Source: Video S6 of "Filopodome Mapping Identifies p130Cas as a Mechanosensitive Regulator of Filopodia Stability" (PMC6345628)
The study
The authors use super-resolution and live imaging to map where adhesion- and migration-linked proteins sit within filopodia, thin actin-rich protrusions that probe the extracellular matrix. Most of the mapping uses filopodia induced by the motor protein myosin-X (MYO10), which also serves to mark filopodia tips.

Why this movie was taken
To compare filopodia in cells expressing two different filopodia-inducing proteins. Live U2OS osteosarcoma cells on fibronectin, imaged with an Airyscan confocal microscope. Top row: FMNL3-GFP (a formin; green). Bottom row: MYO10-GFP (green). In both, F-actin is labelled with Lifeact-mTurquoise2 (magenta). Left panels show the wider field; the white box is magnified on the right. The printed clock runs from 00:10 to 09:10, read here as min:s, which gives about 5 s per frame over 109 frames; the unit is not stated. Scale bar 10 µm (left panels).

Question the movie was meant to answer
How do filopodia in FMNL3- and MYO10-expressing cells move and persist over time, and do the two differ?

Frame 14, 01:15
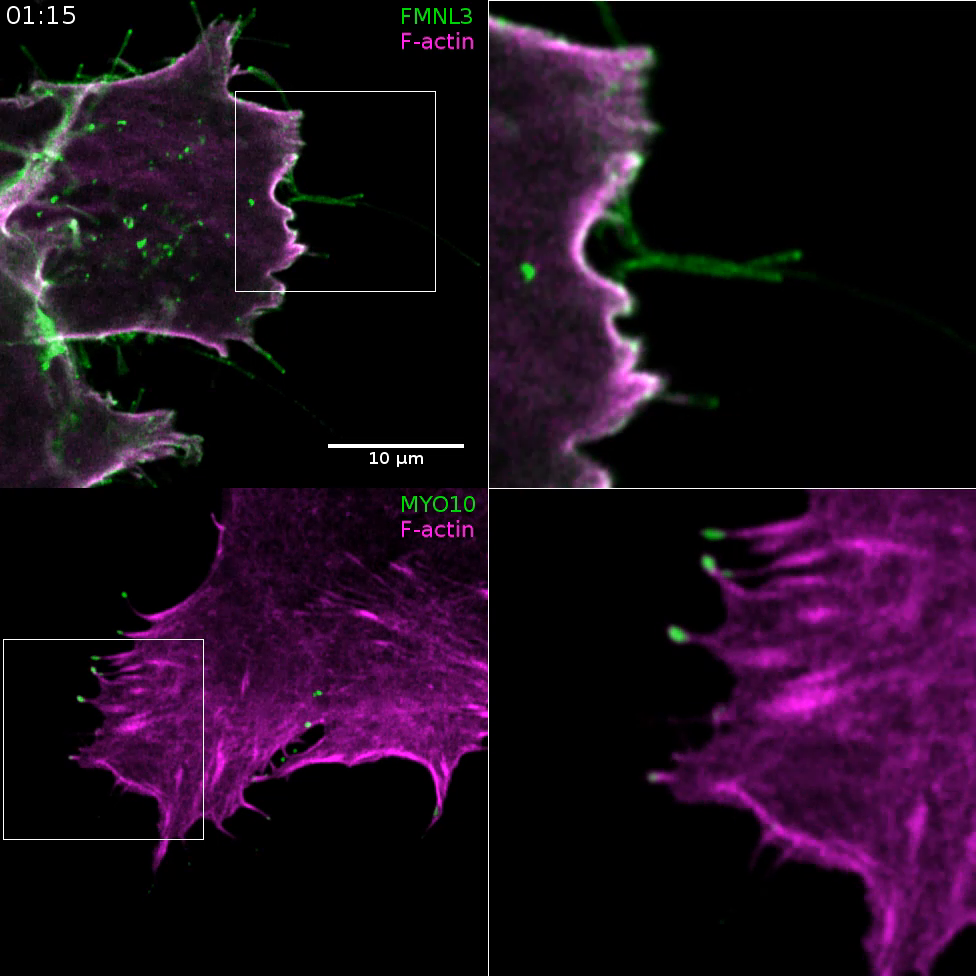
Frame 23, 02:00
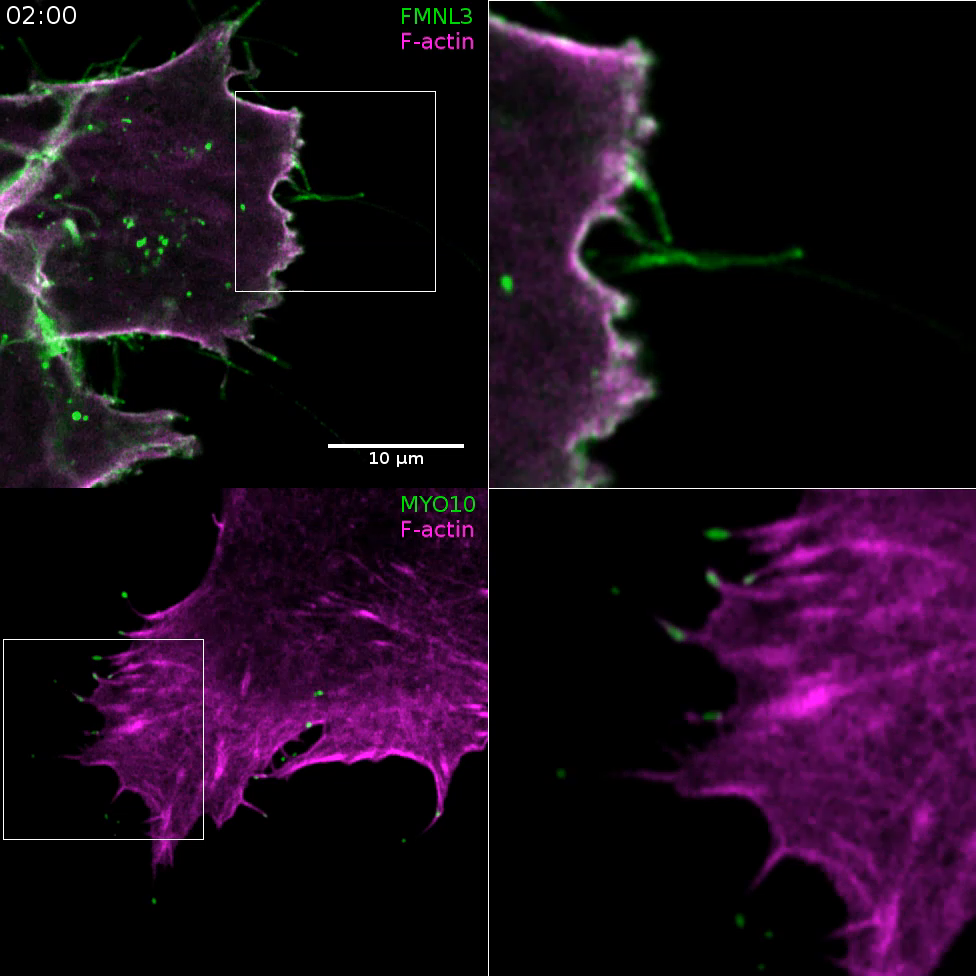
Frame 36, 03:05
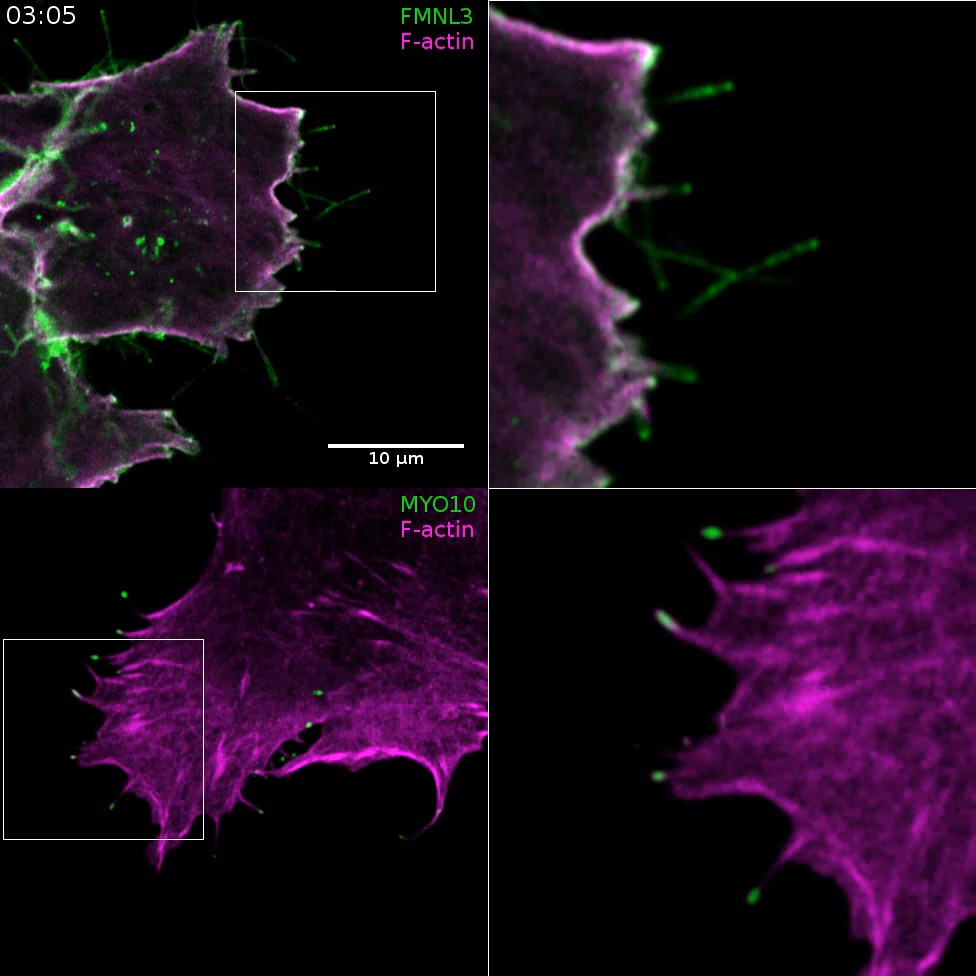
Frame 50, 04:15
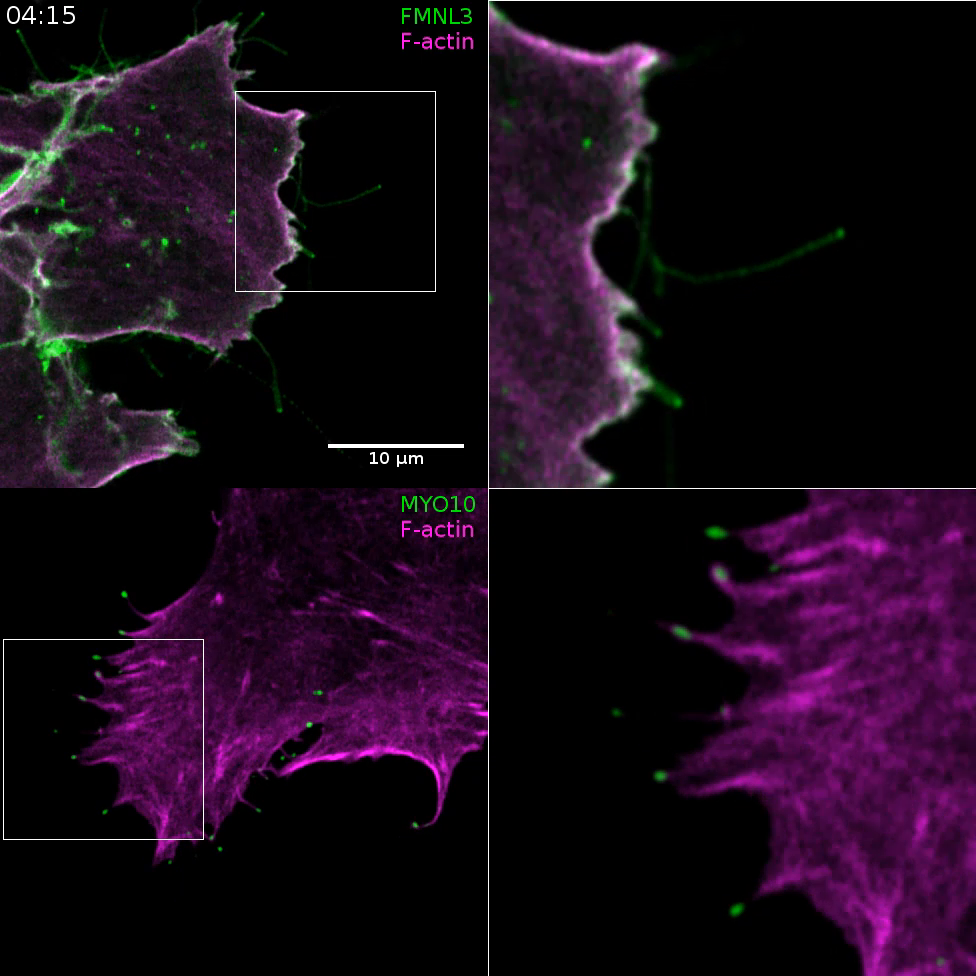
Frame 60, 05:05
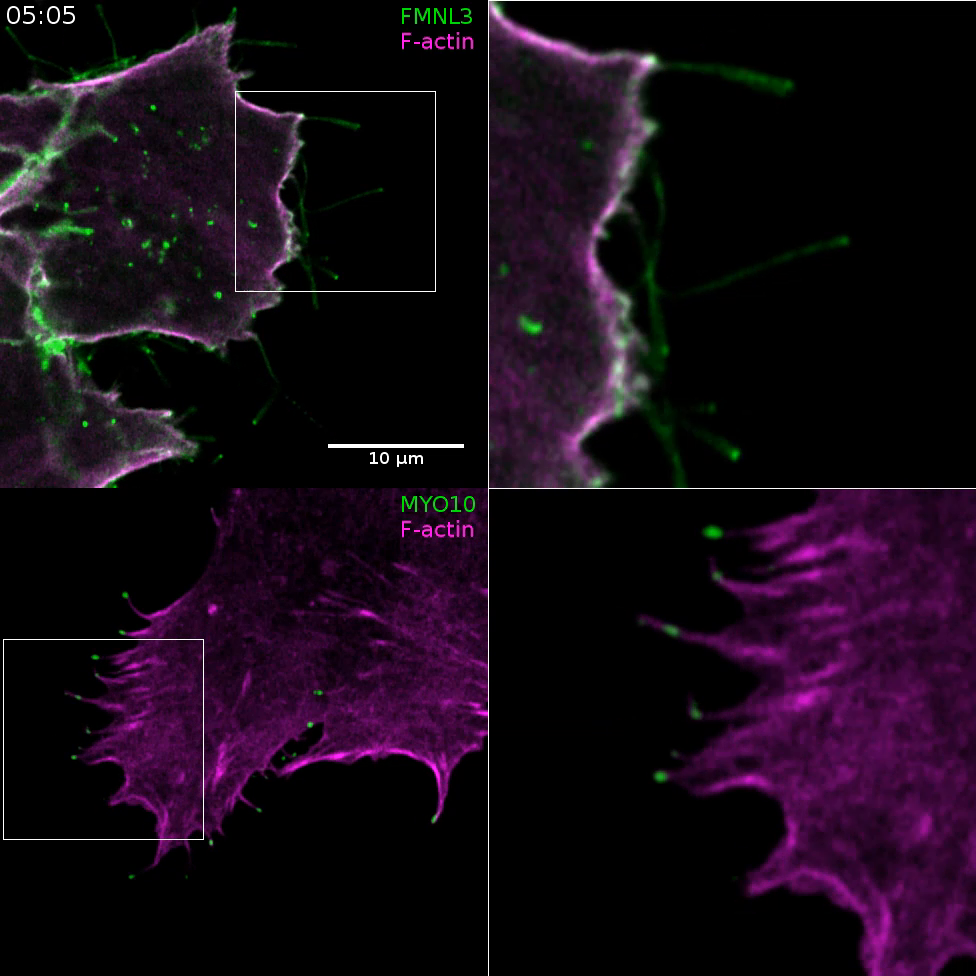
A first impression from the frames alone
Motor is handed from a paused cap to a new tip 2–3 µm ahead, sometimes leaving a pool on the shaft. Seen: as a bright cap dims, a thin actin thread grows past it and a smaller MYO10 spot appears ahead. Between about 04:30 and 05:15 the third filopodium carries two pools at once, one at its distal tip and one near the old cap position; by 05:30 only one brighter cap remains. Known: MYO10 walks to barbed ends, and repeated extension from paused tips has been described in other cells (PMC5651867). Inference: part of the motor pool leaves while part is retained, perhaps by adhesion; the later bright cap suggests the pools merge. This makes cap brightness a readout of pausing rather than growth.

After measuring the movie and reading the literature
Filopodia regrow past a stalled motor cap
In four regrowth events on three filopodia of one cell, a bright myosin-10 cap faded in place while a small motor spot appeared 2-3 µm ahead; in one of them the old cap clearly persisted and the two spots later came together.

The source of the new tip's motor cannot be tested in this file: there is no photoactivation, no z-stack and no raw intensity. The one available test, whether the two pools add up, came out against a simple hand-over.

What is seen is solid. Myosin-10 gathers in bright caps at filopodium ends. In 4 of 4 measured events, on three filopodia of one cell, the cap loses 58-98% of its displayed signal, a thin actin thread grows beyond it, and a dim MYO10 spot appears 1.8-3.0 µm ahead. A neighbouring cap stays steady, so the change is local. In 1 of 4 events the old cap persists: at frames 51-62 both spots sit on one thread for about a minute, then the distal one withdraws onto the old cap. In the other three the old cap nearly vanishes.

Several measurements go against the first reader's account. Fading begins before any distal spot is visible. The displayed total falls by 46-77% and partly or fully recovers in the three events that shorten. In two events distal signal rises mainly while the tip shortens. Lifeact falls with MYO10 in three of four. Clipped background or a tip lifting out of the optical section could produce part of this; so could motor returning to the cell while new motor arrives. Forward hand-over of some motor is possible but undemonstrated. Cap brightness as a readout of pausing appears in pooled steps but not across tracks.

Retention by adhesion has one indirect support. In the talin movie, one filopodium keeps a talin cap at a pause site while a second talin spot advances and withdraws; MYO10 is not displayed. Nothing similar was found in the sampled parts of the BCAR1 and PI(3,4)P2 movies.

The source paper uses this video to contrast stable MYO10 with hovering FMNL3 filopodia, and neither its text nor Figure 7I separates the pools. The behaviour is known: PMC11527427, in the same cell line, describes a new Myo10 tip emerging from an existing filopodium as second-phase elongation, and PMC5651867 reports second extensions of 2.45 µm from paused tips, with integrin and vinculin at the turn. What may remain is the persistent pool that recaptures the tip, seen once. Separately, 1 µm spot linking, the distance used in the paper's lifetime method, split 2 of these 4 events in my own tracking. I judge the observation real, the mechanism partly supported, and the phenomenon already known.

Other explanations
1. Independent supply: old cap disperses rearward and new motor comes from the cell. For: fading precedes the distal spot and the sum falls then recovers; intrafilopodial traffic is published. Against: no travelling spot was identified at 5 s sampling. About 40%, probably mixed with hand-over.
2. Local focus or height change. For: Lifeact and MYO10 fall together in 3 of 4 events, the distal spot often looks detached from visible actin, and signal rises as tips shorten, whereas published retracting puncta do not gain motor. Against: Lifeact at the site rises in B1, B2's old pool stays compact, the neighbouring cap is steady. About 50% as a contributor, under 10% as the whole.
3. Distal spot belongs to another filopodium. Against: continuous thread in B2 at f55-62 and withdrawal onto the same cap. Under 5% for B2; about 10% for A and C, where a gap remains.
4. Whole-field bleaching, drift or editing: excluded as main cause.

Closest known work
PMC11527427 (opened, passages), nearest: U2OS, Myo10; "a new filopodial tip can emerge from an existing one", second-phase elongation, 51 trajectories, median 290 Myo10 at the new punctum; speed falls with Myo10 number. Same cell line, motor and event. Left over here: loss of the old cap (4 of 4) and coexistence plus reunion (1 of 4), not followed in the passages read.
PMC5651867 (opened): COS7; pause, retraction, second extension of 2.45 ± 1.24 µm with direction change; integrin-β1, vinculin and Arp2/3 at the turning point. Motor left behind is not quantified in the passages read.
Watanabe et al. 2010 (JBC), cited for second-phase elongation: not openable by the id tried; may already describe residual motor.
PMC5077179: search result only.

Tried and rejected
Whole-field focus, bleaching and drift (rejected). Closed transfer of motor (not supported: sum falls 46-77%). Retained cap as a rule (1 of 4 only). Cap brightness as a pausing readout (pooled yes, per track no). Repeat in the BCAR1 and PI(3,4)P2 movies (not found in areas sampled). My tracker is not the authors' TrackMate and may switch between neighbouring spots.

